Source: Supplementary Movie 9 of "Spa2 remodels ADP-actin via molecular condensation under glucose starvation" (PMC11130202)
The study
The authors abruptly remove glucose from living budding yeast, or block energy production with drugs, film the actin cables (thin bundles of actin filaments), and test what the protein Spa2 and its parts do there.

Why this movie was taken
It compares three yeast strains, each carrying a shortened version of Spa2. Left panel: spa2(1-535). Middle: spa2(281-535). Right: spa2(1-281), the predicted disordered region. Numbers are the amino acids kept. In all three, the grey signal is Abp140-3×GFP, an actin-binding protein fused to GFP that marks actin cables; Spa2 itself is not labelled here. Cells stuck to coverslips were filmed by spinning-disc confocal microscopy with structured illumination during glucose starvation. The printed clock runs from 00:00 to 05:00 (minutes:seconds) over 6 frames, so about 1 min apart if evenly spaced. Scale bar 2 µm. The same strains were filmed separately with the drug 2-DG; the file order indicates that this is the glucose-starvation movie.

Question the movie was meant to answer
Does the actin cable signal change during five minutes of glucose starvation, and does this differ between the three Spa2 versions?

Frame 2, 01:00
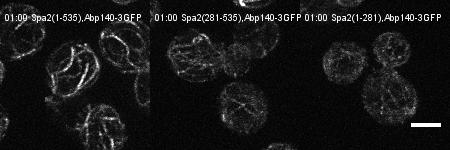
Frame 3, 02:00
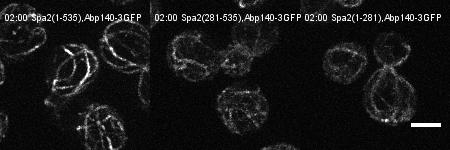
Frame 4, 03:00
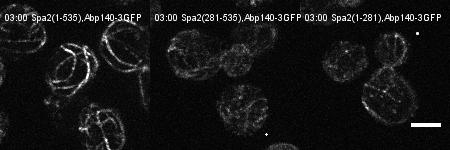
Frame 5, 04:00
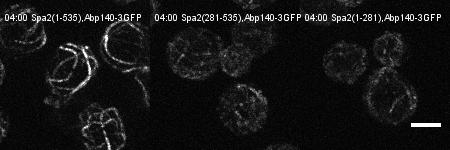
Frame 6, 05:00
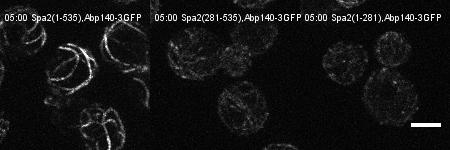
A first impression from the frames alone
Actin bundles leave the cell interior and settle as a ring along the cortex. Frames: at 01:00 an arched bundle crosses the cell body. From 02:00 two nested bundles diverge from a cortical node, and by 04:00-05:00 the main one hugs the rim while the interior is nearly empty. Knowledge: stiff filaments confined in a sphere lower their bending energy by lying along the largest circumference. Inference: as bundles thicken and stop turning over, elasticity rather than polarity cues may set their final position, so the ring would be a mechanical readout of stiffening. Rotation or focal drift could look similar.

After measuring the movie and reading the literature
Actin bundle shifts sideways, no cortical ring shown
In one starved yeast cell a bright actin bundle appears near the middle of the flattened image and is later seen nearer the edge, but the main step falls between two frames, depth is missing, and only 2 of 4 cells of this strain (and 2 of 5 cells of the comparison strains) show an outward trend, so stiffening into a ring is not shown.

First, what cannot be tested: this file has no depth information, no membrane marker and one frame per minute, so whether a bundle left the cell interior, and why, is open.

After glucose removal, spa2(1-535) cells gain bright actin bundles within a minute. The reader saw the main bundle of one cell cross the body at 01:00 and lie near the edge by 04:00-05:00, and proposed that stiffening drives it there.

The shift in the image is real in that cell. Its outline does not drift, central signal falls about fourfold while outer signal rises, and both bundle ends stay put while the middle moves. But the bundle stops at about 0.70 of the radius, 0.6 um inside the projected edge, and rim strands were already there at 01:00. The large step falls between 01:00 and 02:00, with the old path dimming and the new one brightening, so movement and replacement look the same. Only about 0.25 um of later drift is trackable.

Counts do not support a rule. Signal moves outward in 2 of 4 spa2(1-535) cells and inward in the other 2; it also moves outward in 2 of 5 cells of the strains without thick bundles. Elsewhere it is 2 of 7 cells, both wild type, while a third wild-type cell ends with its brightest bundle across the face.

The paper's stacks are deeper than the cell and its figures are maximum projections. If the movie is too, an 'interior' bundle may be a cable on the top or bottom surface, and the change a swing of about 40 degrees around it. That reading, including replacement, is my best explanation (about 70%, inferred). Against it, a sphere model shows that the later path is shorter and costs about 14% less bending energy, though its curvature is almost the same; a mechanical preference is therefore possible (about 10%). Rotation about the node axis (about 12%) is not excluded: the upper arc moves the opposite way and tracking of the lower rim was poor.

The paper plots cable intensity; I found no account of bundle position in the text passages, Figs 1-2 or Supplementary Fig. 3, and Fig. 2e shows bundles both across and around cells. In vesicles, a periphery preference of crosslinked actin bundles, attributed to bending energy, is published (PMC8478941). What would be new is the same in living yeast, and this movie does not show it.

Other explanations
1. Replacement rather than movement: part of the best explanation; not separable at 1 min sampling. For movement: same nodes, similar brightness. 
2. Elastic relocation of a stiffening bundle, about 10%. For: 2 of 4 spa2(1-535) cells go outward; modelled bending energy falls 14-25%; periphery preference is known in vesicles. Against: 2 of 4 go inward; 2 of 5 cells without thick bundles also go outward; the bundle stops at r/R 0.70; in a wild-type cell the brightest bundle ends straight across the face (0.21 to 0.53), and a cbp2 cell stays near 0.5-0.6 for 30 min. A great circle over the top also projects as a straight line, so these counter-examples are not decisive. 
3. Rotation about the node-to-node axis, about 12%. For: would leave both nodes fixed; the upper arc moves the opposite way; template matching of the lower rim was poor and shifted (scores 0.60-0.73), so it does not prove that strand still. Against: intensity along the lower rim path persists, top rim fixed, cells stuck down with concanavalin A. 
4. Focus drift, about 3%: stack deeper than the cell, rim strands stay sharp. 
5. Pushing by an organelle such as the vacuole, about 5%: untested, no marker.

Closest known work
Nearest: PMC8478941 (opened): alpha-actinin actin bundles in vesicles prefer the periphery, attributed by its authors to minimised bending energy, with stiffening as crosslinker increases. Same idea; reconstituted, larger, 3D. What would be left as new is the same behaviour in living starved yeast, which is not shown here. 
PMC8050101 (opened): crosslinked bundles condense into rings in vesicles; membrane attachment raises the chance and sets curvature. 
PMC5349148 (opened): live glucose-depleted yeast keep Abp140-GFP cables; 10-80 min, no position analysis. 
PMC11130202 (source, opened): same cells; thickening, not position. 
PMC11009352, PMC13039813 (abstracts only): rings and shells in condensate droplets.

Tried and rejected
Drift: under 0.5 px for this cell. Bleaching alone: inner signal falls while outer rises. A general or strain-specific outward response: 2 of 4 spa2(1-535), 2 of 5 other truncations, 2 of 7 cells in other movies; the measure does detect the target cell. Circles were placed by hand, some cells are cut by borders or labels, dim cells have thresholds near background, and fixed circles ignore cell movement, so single values are approximate. My first claim that bending energy hardly differs between paths was too strong: a sphere model gives a 14-25% fall, through length, not curvature. Template matching on the upper arc (0.17-0.53) and lower rim (0.60-0.73) was too poor to use, and the left-rim patch jumped onto the main bundle.

